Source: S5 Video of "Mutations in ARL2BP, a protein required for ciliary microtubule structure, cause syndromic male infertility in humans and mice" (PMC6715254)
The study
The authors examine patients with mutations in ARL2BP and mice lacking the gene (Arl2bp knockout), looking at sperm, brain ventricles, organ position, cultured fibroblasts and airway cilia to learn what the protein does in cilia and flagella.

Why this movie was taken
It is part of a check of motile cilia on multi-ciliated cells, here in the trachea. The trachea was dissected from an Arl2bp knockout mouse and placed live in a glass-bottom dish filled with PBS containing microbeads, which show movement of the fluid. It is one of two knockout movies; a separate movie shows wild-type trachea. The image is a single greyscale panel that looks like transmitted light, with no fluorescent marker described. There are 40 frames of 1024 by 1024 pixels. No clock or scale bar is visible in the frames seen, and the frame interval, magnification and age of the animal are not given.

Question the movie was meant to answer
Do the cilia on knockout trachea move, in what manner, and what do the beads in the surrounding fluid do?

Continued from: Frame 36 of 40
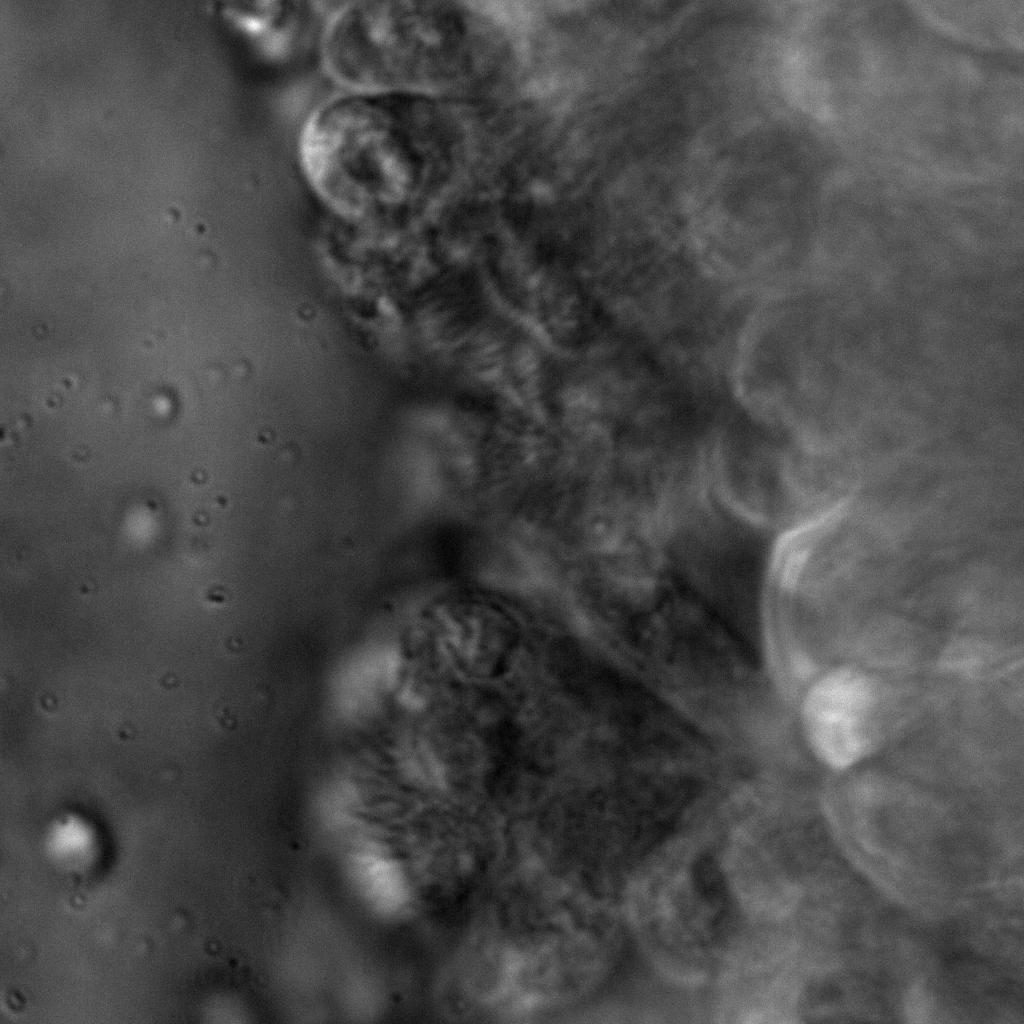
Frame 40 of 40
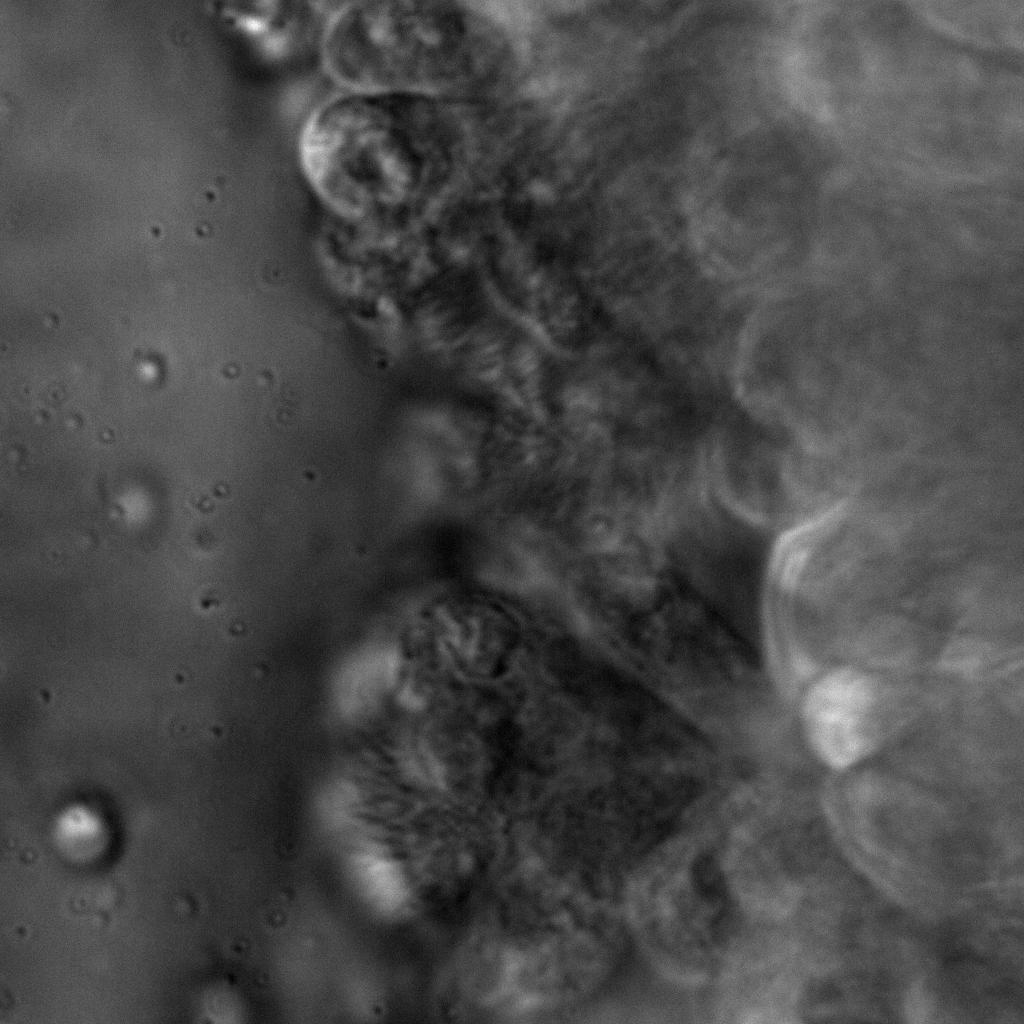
Slow movement along the tissue resumes, and the knockout epithelium ends the movie with still cilia and no fast directed stream. The smaller bright particle advances most toward the smooth rounded cell, the blurred one follows, and the large bright particle also makes several small steps that way while edging toward the tissue, so the near-stop I described was only a pause. The bead pair disagrees, tumbling and ending slightly backward, which fits Brownian motion on weak, uneven drift.

The dark bead beside the lower cell's fringe is the most telling: it blurs and shifts slightly outward but stays opposite the same cilia throughout. Near a beating wild-type fringe, beads are carried well along the edge in as many frames. If this one lies at the cilia's depth, they exert little net push there.

The fringe persists with its shafts unmoved from one frame to the next. Cilia-like projections are thus present on these cells without a visible beat. Losing ARL2BP may have left them undriven, but the cause is not settled: tufts beat in the other knockout movie, and one tuft stays still in the wild type, so damage during dissection could also have stopped these cells.

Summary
In a normal airway, multiciliated cells move fluid when dynein-driven bending of many 9+2 cilia shares one direction, and ARL2BP loss could disturb how these axonemes are built or driven; in sperm of a patient lacking ARL2BP the axonemes are disorganized (PMC13504459). This knockout trachea bore hair-like, probably ciliary, fringes from frame 1 to frame 40, most clearly on the lower bulging cell, and they did not visibly beat. The shafts moved no more from frame to frame than the cell bodies did. In the wild-type movie the beating fringes, and in the other knockout movie several tufts, changed in every frame.

The fluid nevertheless crept along the tissue toward the smooth rounded cell, unevenly and with pauses: most evidently in frames 1–6 and 16–31, almost stopping in 31–36 and resuming by 40. From first frame to last, three followed particles all ended farther that way and farther from the tissue. Small beads mainly jittered, but pooled they shared a slow drift, about 2 pixels per frame against about 10 in the wild-type movie, if the two were recorded alike. With the visible cilia still and no faster flow beside the fringe, passive dish drift or tissue out of view is the likelier source.

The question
The movie answers most of it. The knockout cells here have cilia-like projections, but no ciliary movement is seen: the lower fringe and the upper striations keep their shafts in place in all 40 frames, and later small displacements are the whole tissue creeping. Sampling is too unknown to read a beat frequency, and cilia in the wild-type mouse trachea typically beat near 20 times a second (PMC12566158), but sparse sampling would scramble the shafts rather than freeze them. The beads show Brownian motion on a slow, intermittent drift, with no fast directed stream; in frames 23–31 a bead lingers over the upper lobe of the fringe, and in 36–40 another stays opposite the lower cilia. This does not show that ARL2BP loss stops all tracheal cilia. In the other knockout movie tufts beat, described by the authors as partly uncoordinated with beads still moved one way, and in the wild type one tuft is still. ARL2BP loss and dissection damage both remain possible causes here; counting beating and still tufts across several animals of each genotype would separate them.

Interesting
1. The large bright particle sharpens from a blur in frame 1 to a rimmed sphere by frame 40, so it is probably changing depth. It could be a lipid droplet or shed cell rather than a supplied bead, rising or sinking on its own. I am fairly sure of the focus change, unsure of its identity. Lipid and membrane dyes with focal stacks would test this.

2. The same knockout gives a still fringe here and vigorously moving tufts in the other movie. Losing ARL2BP may leave axonemes variable, some able to beat and some not, or these cells may have run out of ATP or been injured at the cut edge. My confidence is low. Adding ATP to permeabilized cells would help: still cilia that restart have working axonemes, while those that stay still are probably built wrongly, which electron microscopy could check.

3. Two beads meet around frames 12–13 and then stay together, tumbling, to frame 40. They may be joined by mucus or by simple adhesion; mucus could also hinder transport, though it would not by itself explain cilia that do not bend. My confidence is low to moderate. Mucin staining, washing and bead tracking in tissue-free PBS would test it.

